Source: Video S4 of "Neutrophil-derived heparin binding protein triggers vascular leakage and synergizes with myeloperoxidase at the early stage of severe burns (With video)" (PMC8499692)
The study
The authors examine how proteins released by neutrophils, including heparin binding protein (HBP) and myeloperoxidase, act on blood vessels early after severe burns, using patient samples, cultured endothelial cells, and live imaging of vessels in mice.

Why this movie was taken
It is the recombinant HBP (rHBP) condition in a set that also has sham, burned and other injected mice. An anaesthetised C57BL/6 mouse has a flap of abdominal skin freed and viewed by confocal microscope (Zeiss LSM 900). Red is Texas Red dextran (70,000 MW), a plasma tracer injected into the tail vein; it shows where plasma is. rHBP was also given by tail vein (1.5 µg/g in the related figure). The movie represents a 15-minute shot; frame interval is not given. Scale bar 50 µm according to the supplement. Two panels, split by a white bar, show similar vessel patterns; the paper does not say how they differ. A time label in minutes appears under the right panel but is only partly legible.

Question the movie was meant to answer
Does the distribution of the plasma tracer in and around the vessels change after rHBP injection, and if so, when and where?

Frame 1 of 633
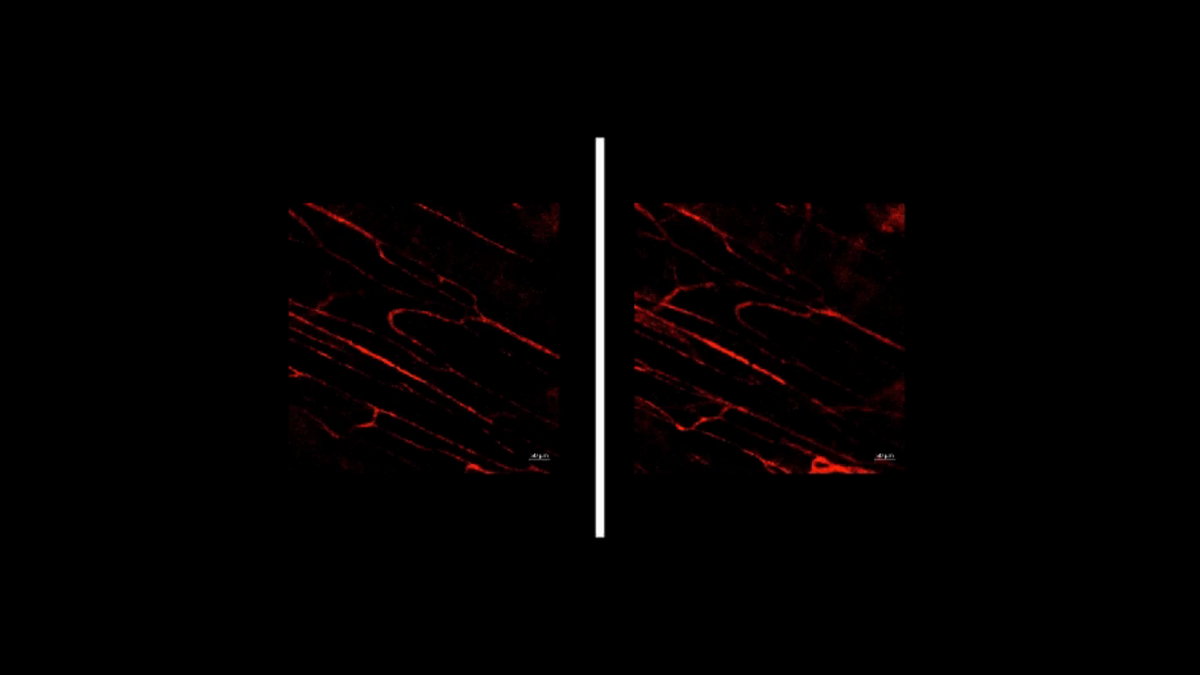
The vessels are skin-flap microvessels of a living mouse, carrying plasma labelled with 70 kDa dextran. Many run straight and parallel with short cross-links, and one makes a hairpin turn. This layout is typical of capillaries along muscle fibres, so they probably supply the thin muscle sheet under the skin. Their endothelial cells normally hold plasma proteins in with a surface glycocalyx and VE-cadherin junctions; dextran of this size, close to albumin, crosses slowly.

HBP is a cationic protein released by activated neutrophils. In other work it binds endothelial proteoglycans, raises calcium and drives cytoskeletal contraction that opens gaps between cells, classically in postcapillary venules. Injecting rHBP asks whether the protein alone can loosen this barrier.

For now the barrier looks largely intact: dextran outlines narrow lumens, and the tissue between them is nearly dark. The broken, beaded signal along thin capillaries probably reflects red cells displacing plasma, or segments leaving the focal plane. Diffuse dextran haze at a few margins, stronger in one of the two views, could be early leakage or out-of-focus vessels. Because the injection time relative to this frame is unknown, this is a starting point rather than a proven untreated baseline.

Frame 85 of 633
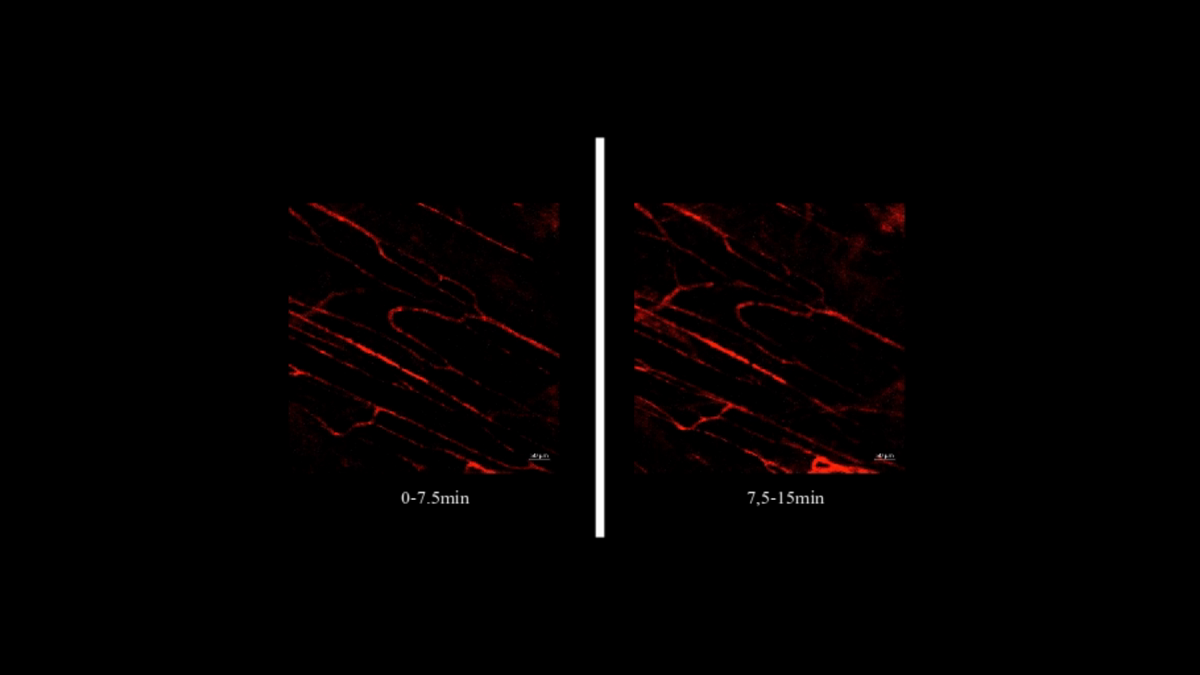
The capillary barrier shows no new leak within either view over this interval: dextran stays in narrow lumens and the tissue between them remains dark. In the early half, the cross-linked capillary in the lower part of the field gains plasma signal along a segment that was almost empty. In the later half, the hairpin's distal limb brightens within the first seconds and stays so. Plasma refilling is possible, but the early-half sheet also slides about 4 µm toward the upper margin, so some segments are probably moving into the focal plane.

The time labels now show that the two views are successive halves, 0-7.5 and 7.5-15 min, apparently of one network. My earlier comparison therefore becomes one across time: in the later half, dextran haze is stronger at the margins and around the parallel capillaries near one edge. This would fit plasma escaping through loosened endothelial junctions after rHBP. However, some capillaries have dimmed while others have appeared, so the tissue plane probably shifted too, and the haze could come from deeper vessels. Leakage is plausible, not established.

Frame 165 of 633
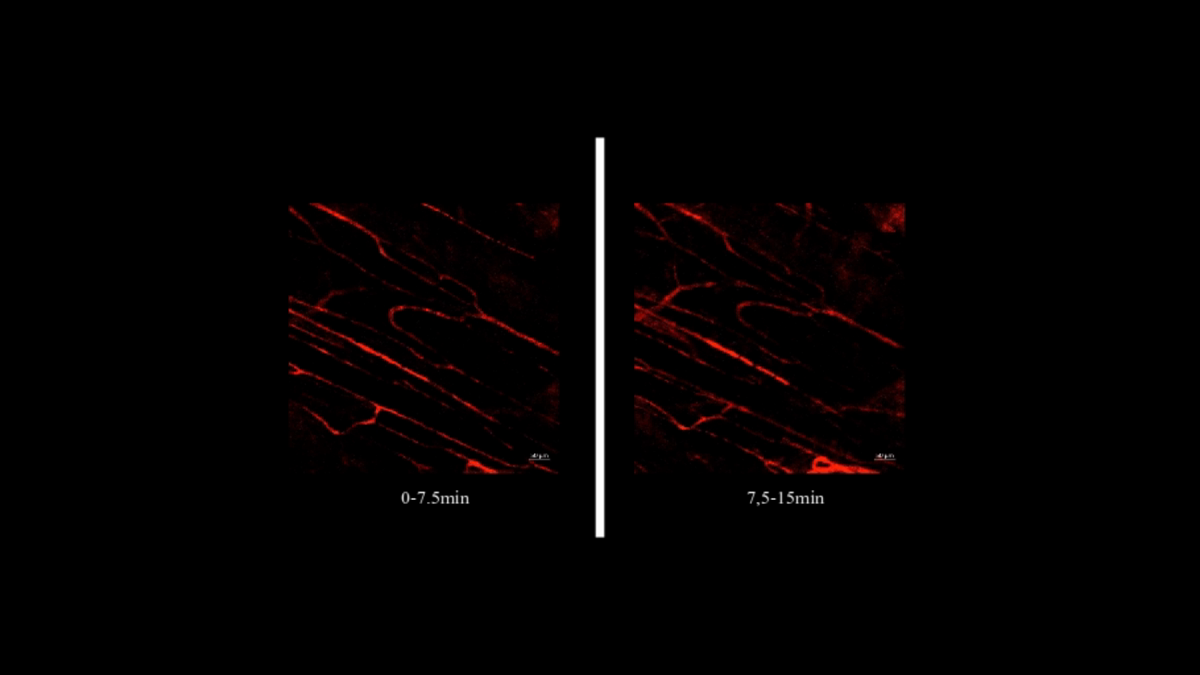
The endothelial barrier again shows no progressive leak: in both halves dextran stays within sharp-edged lumens, and the tissue between the parallel capillaries remains dark. If each half plays evenly across the movie, this interval covers only about a minute, short for a 70 kDa tracer to build up visibly unless large gaps opened.

In the early half, several lower capillaries and their cross-link carry a brighter, more continuous plasma column. The muscle sheet starts to slide again near the end of the interval, so a shift through focus fits, although better plasma filling could contribute.

In the later half, the brightest capillary is interrupted by short dark gaps, most likely blood cells displacing plasma. They hold the same places for most of this interval, then begin to move together along the lumen near its end. A stalled file of cells that starts to creep would do this.

The later-half hairpin's distal limb dims, and the marginal haze persists without clearly spreading. The wide, bright vessel at the lower edge, possibly a venule, shows no growing halo.

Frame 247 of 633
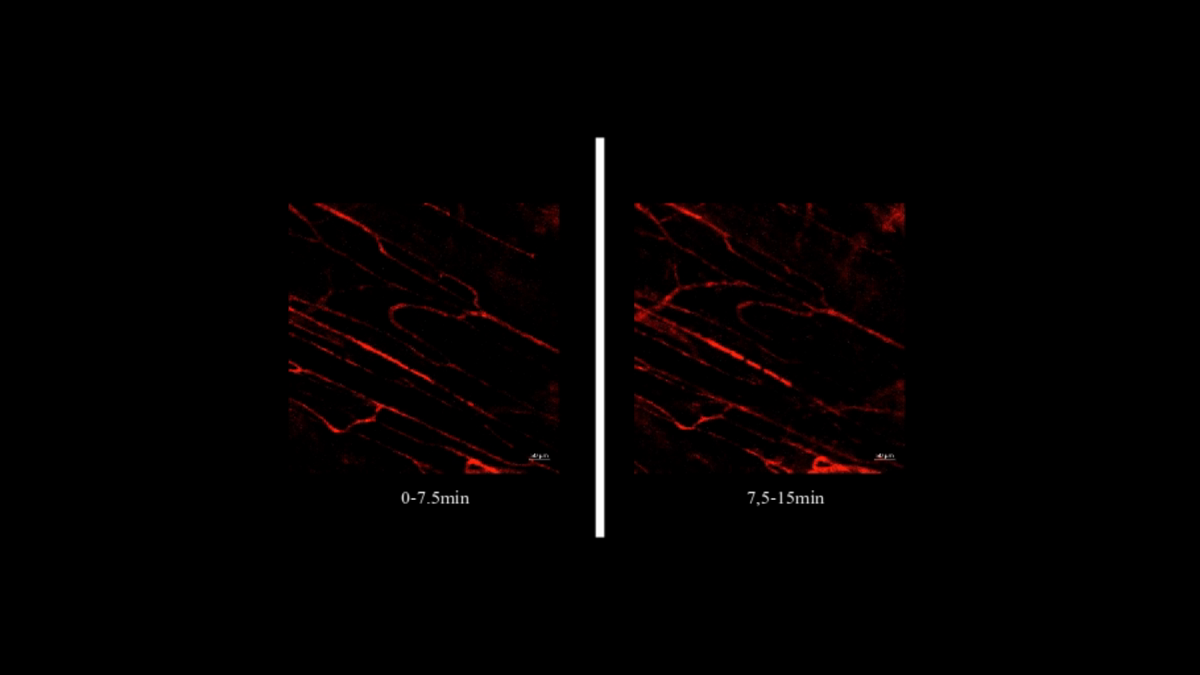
The capillary walls still retain the tracer: in both halves the parallel lumens keep sharp edges, the tissue between them stays dark, and the marginal haze neither spreads nor clearly brightens. If rHBP is loosening junctions here, the escape is too slow or too small to see over this interval.

In the early half, the sheet slides about 4 µm further toward the upper margin, which carries more of the lower-edge vessel into view as a loop around a dark centre. The oblique branch dims while a short upper side branch emerges from it. The loop and side branch resemble the later half, so tissue movement probably explains part of the difference between halves, weakening the case for leakage.

In the later half, the oblique branch fills into a longer, continuous arc, through better perfusion or focus. In the brightest capillary, the dark gaps and the far end of the plasma column advance together, the gaps by roughly 13-20 µm in about a minute. That suggests blood cells creeping in single file, far slower than ordinary capillary flow.

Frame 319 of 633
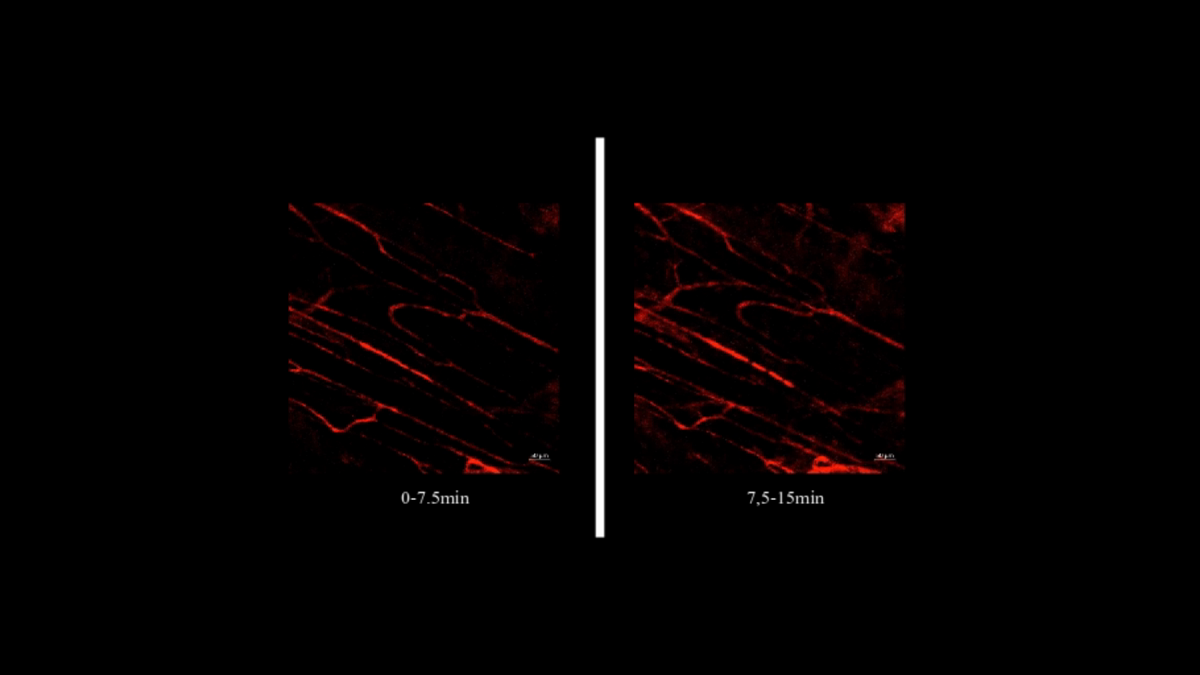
The capillary barrier still holds the dextran in as far as its shape shows: no halo grows from a vessel wall, and the tissue between the parallel vessels stays very dark. In the later half, however, the whole field brightens by about a fifth between two consecutive scans, roughly 10.7 min, lumens and hazy tissue together. Endothelium cannot leak everywhere within about 3 s while its lumens brighten too, so a changed gain or laser setting is likely, and haze before and after this moment cannot be compared directly.

In the later half's brightest capillary, the gaps keep creeping the same way, by about 12 µm, so very slow blood cells remain the best reading. Leukocytes lodged in the lumen are possible, since HBP can activate leukocytes in other work, but dextran cannot identify the cell type.

Beside the lower cross-link, a faint second limb emerges and closes a small capillary loop, starting before the brightening, through plasma refilling or a slight focus shift. In the early half, the curved connection joining the hairpin's junction dims, without dextran appearing outside it.

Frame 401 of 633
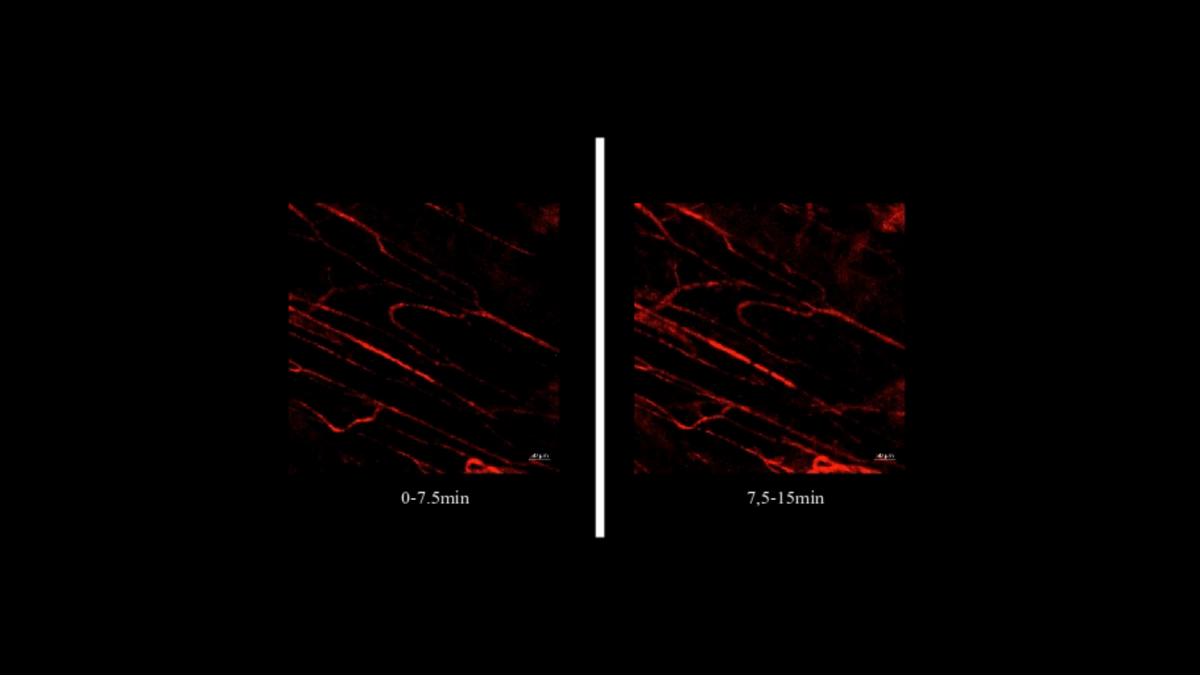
The capillaries still hold most of the 70 kDa dextran in their lumens, and the tissue between the parallel vessels stays dark. Yet the haze strengthens modestly: in the early half, the upper-corner patch gains about a quarter while the lumens do not brighten. In the later half, several patches gain about 10-20%, more than the lumens. No front moves out from a vessel wall, so slight local leakage and deeper vessels nearing focus both remain possible.

In the later half, a fine curved branch is visible beside the hazy bundle of parallel capillaries. At least part of that haze is therefore probably overlapping or slightly defocused capillaries rather than escaped plasma. In the early half, the arc off the oblique branch brightens and lengthens while its upper side branch persists, further supporting slow movement of the muscle sheet through focus, although better plasma filling could contribute.

The later half's brightest capillary almost stops: its gaps advance only about 5-7 µm in a minute. Because the gaps are unevenly spaced yet stay in register from scan to scan, very slow blood cells explain them better than chance sampling of flowing ones. Neither their identity nor a link to HBP can be established.

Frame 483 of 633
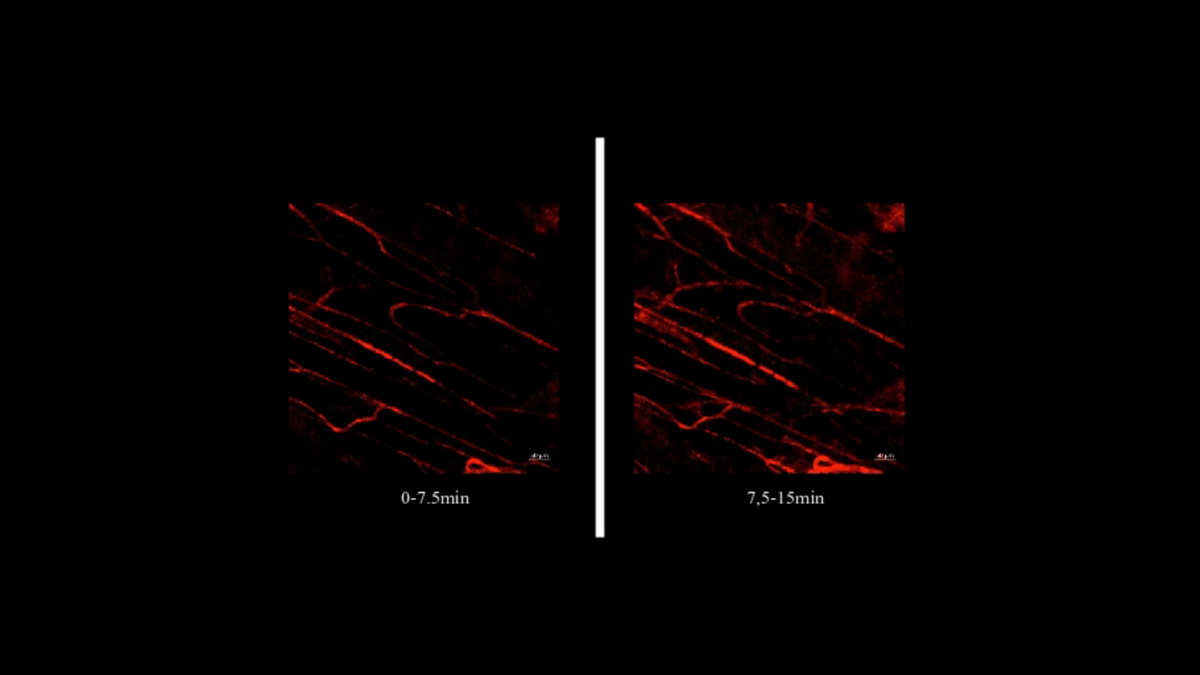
The capillaries are still retaining dextran: tissue beside the sharpest parallel lumens stays dark in both halves. The later-half haze and lumens brighten slightly together without an outward front, while the early-half patches barely change. Any rHBP-induced leak remains below what this view can separate from out-of-focus vessels.

In the later half, the small loop beside the lower cross-link fills in, the branch heading toward the wedge-shaped haze becomes more continuous, and fine spurs appear near the lower capillaries. These signals are linear, so they fit plasma inside vessels, through refilling or focus, better than escaped plasma.

In the early half, the arc off the oblique branch shortens again while its base sharpens. This weakens my earlier idea of a one-way drift toward the later view; fluctuating focus or filling is more likely.

The paired gaps in the later half's brightest capillary resume their creep, advancing about 9-12 µm along the lumen in a minute while the vessel itself barely moves. That is only about 0.2 µm/s, which fits nearly stalled blood cells, but does not link the slowing to rHBP.

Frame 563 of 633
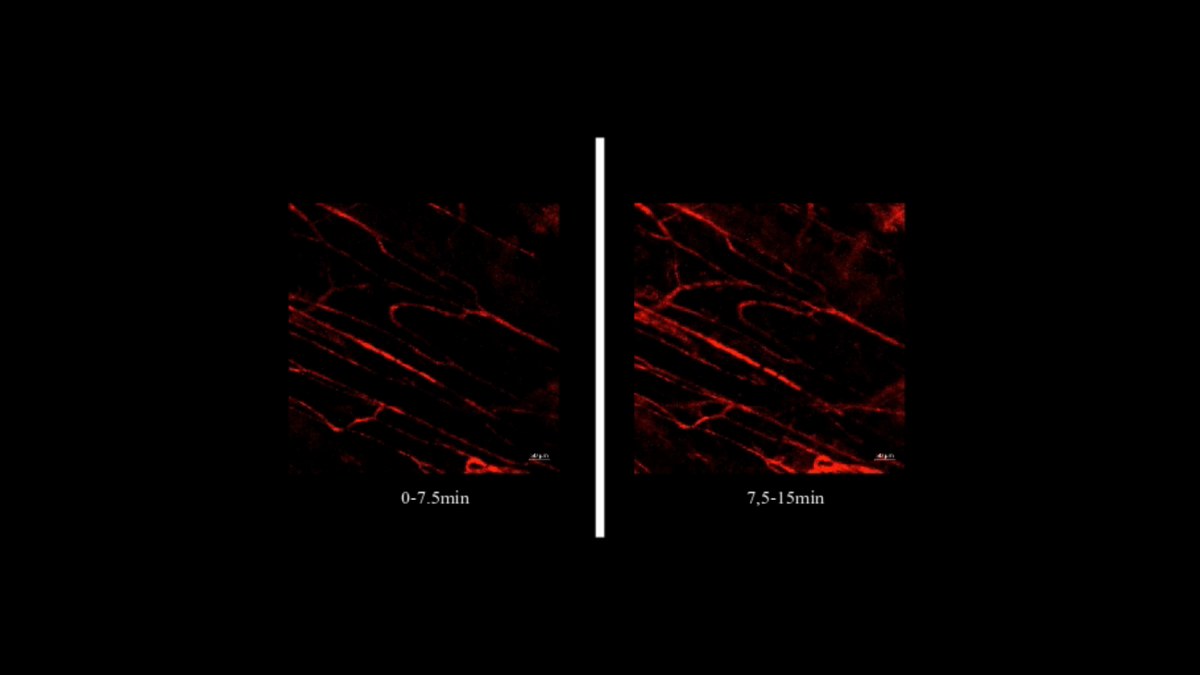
The capillary barrier still holds most dextran in: tissue around the sharpest parallel lumens stays dark in both halves. In the later half, the haze gains no outward front but brightens by roughly 10-20% in most patches, somewhat more than the lumens. The branch toward the wedge-shaped haze and the fine spurs near the lower capillaries weaken again. Dextran escaping into tissue should linger, so their retreat fits changing focus or plasma filling better than leakage.

The later half's brightest capillary keeps its plasma segments and gaps in the same order, carried another 10-12 µm along the lumen while the neighbouring hairpin bend stays in place. This strengthens the case for very slow blood cells. Nothing here ties that slowing to rHBP.

In the early half, one patch beneath the upper margin nearly doubles in brightness while the lumens overall stay level. This is not a general brightening. The patch takes a branched, strap-like shape, and a short vessel nearby sharpens with it, so a deeper vessel nearing focus is likely, though local leakage cannot be excluded. The arc off the oblique branch strengthens as its base dims.

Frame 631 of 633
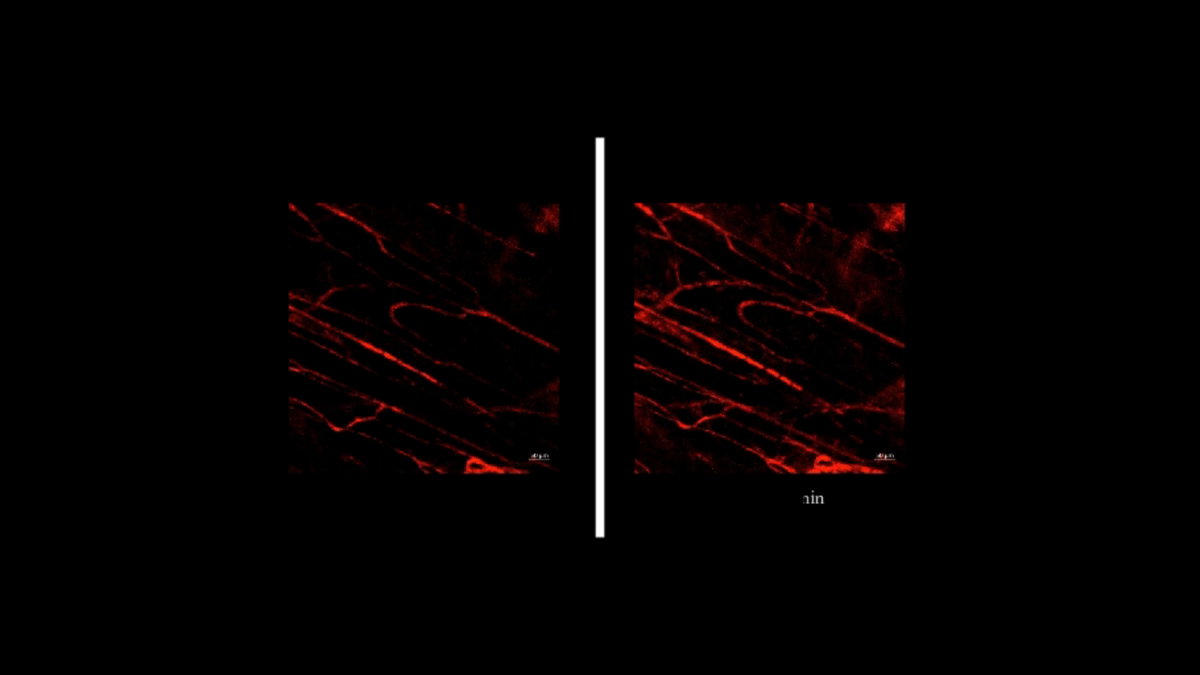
The capillary walls end the recording still retaining most visible dextran: the sharpest parallel lumens have no growing halo and the tissue between them stays dark. In the early half, the diffuse patches strengthen again, by about 15-30%, while the lumens stay level. In the later half they gain only slightly. Because the upper patch keeps its branched, strap-like shape instead of spreading into a cloud, a deeper vessel nearing focus fits at least part of it. Slight local leakage remains possible.

If the halves are continuous, the early half should end looking like the start of the later one. It largely does: the vessel layout matches closely, and the brightest capillary carries a row of three gaps with the same spacing. The main upper and lower-edge patches begin the later half about 15-20% brighter than they end here, so a short break or a setting change between recordings may contribute.

In the later half's brightest capillary, the gaps creep a little further and form a string along the lumen. Their continuous, same-direction movement fits very slow blood cells. The movie alone does not establish an rHBP-driven leak.

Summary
The microvessels, probably muscle capillaries of the mouse skin flap, carry dextran-labelled plasma inside an endothelial barrier. In other work, HBP can open this barrier by binding endothelial proteoglycans and activating Rho-kinase (PMC5050173). Here most of the tracer stays in the lumens for all 15 minutes, and the tissue between the sharpest parallel capillaries remains dark. Times below assume even playback.

From 0 to 7.5 min, the muscle sheet slides roughly 14 µm, mostly in the first 3 min, carrying the lower-edge vessel into view as a loop. Diffuse patches near the upper margin and one lower edge then roughly double while the lumens stay level. The later half opens with nearly the same layout. Its haze changes little until about 10.7 min, apart from a modest rise in the upper corner, when the whole field brightens by about a fifth within one scan, probably an acquisition change. Afterwards haze rises a further 40-75% and lumens about 15-20%. Throughout the later half, blood cells in the brightest capillary appear stalled or creep at about 0.2 µm/s.

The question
Partly. Tracer distribution does change: diffuse signal strengthens in patches near the upper margin, beside the lower hazy corners and around one parallel capillary bundle. The clearest evidence is from about 2.5 to 7.5 min, when the upper patches and the lower-edge wedge of haze roughly double without brighter lumens. The later rise is harder to read, because dim tissue and lumens brighten together after an abrupt field-wide jump. The local increase would fit plasma leakage after rHBP.

The movie does not establish that cause. No halo visibly spreads from an identified vessel, new vessels appear with the haze, and one patch has a branched, vessel-like shape. In the same study's rMPO movie, by contrast, a cloud grows beside a venule while the lumens dim. Injection timing is unknown, and a matched sham recording at fixed depth and gain is needed.

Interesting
1. In the brightest capillary, gaps roughly 10 µm long are stationary for nearly 2 min of the later half, then creep about 70 µm in one direction over 5.7 min. The far end of the plasma column follows more slowly. Their uneven spacing and continuous tracks fit very slow blood cells better than slow sampling of fast ones. Confidence is fairly high for the movement, low for cell type or any link to rHBP. Fast line scans with labelled red cells, leukocytes and platelets, before and after rHBP or vehicle, would test it.

2. Diffuse dextran is patchy, while many capillaries stay sharply bounded. Leak could be restricted to particular vessels, such as venules, or deeper vessels could lie there. Confidence is moderate for the pattern, low for the cause. Z-stacks with an endothelial label and a larger, poorly leaking dextran would separate these.

3. Fine branches, including the small loop beside the lower cross-link, become visible later. Capillary perfusion could be redistributing, but focus change is at least as likely. Confidence is low. Repeated z-stacks with endothelial label and flow measurements before and after rHBP or vehicle would test it.

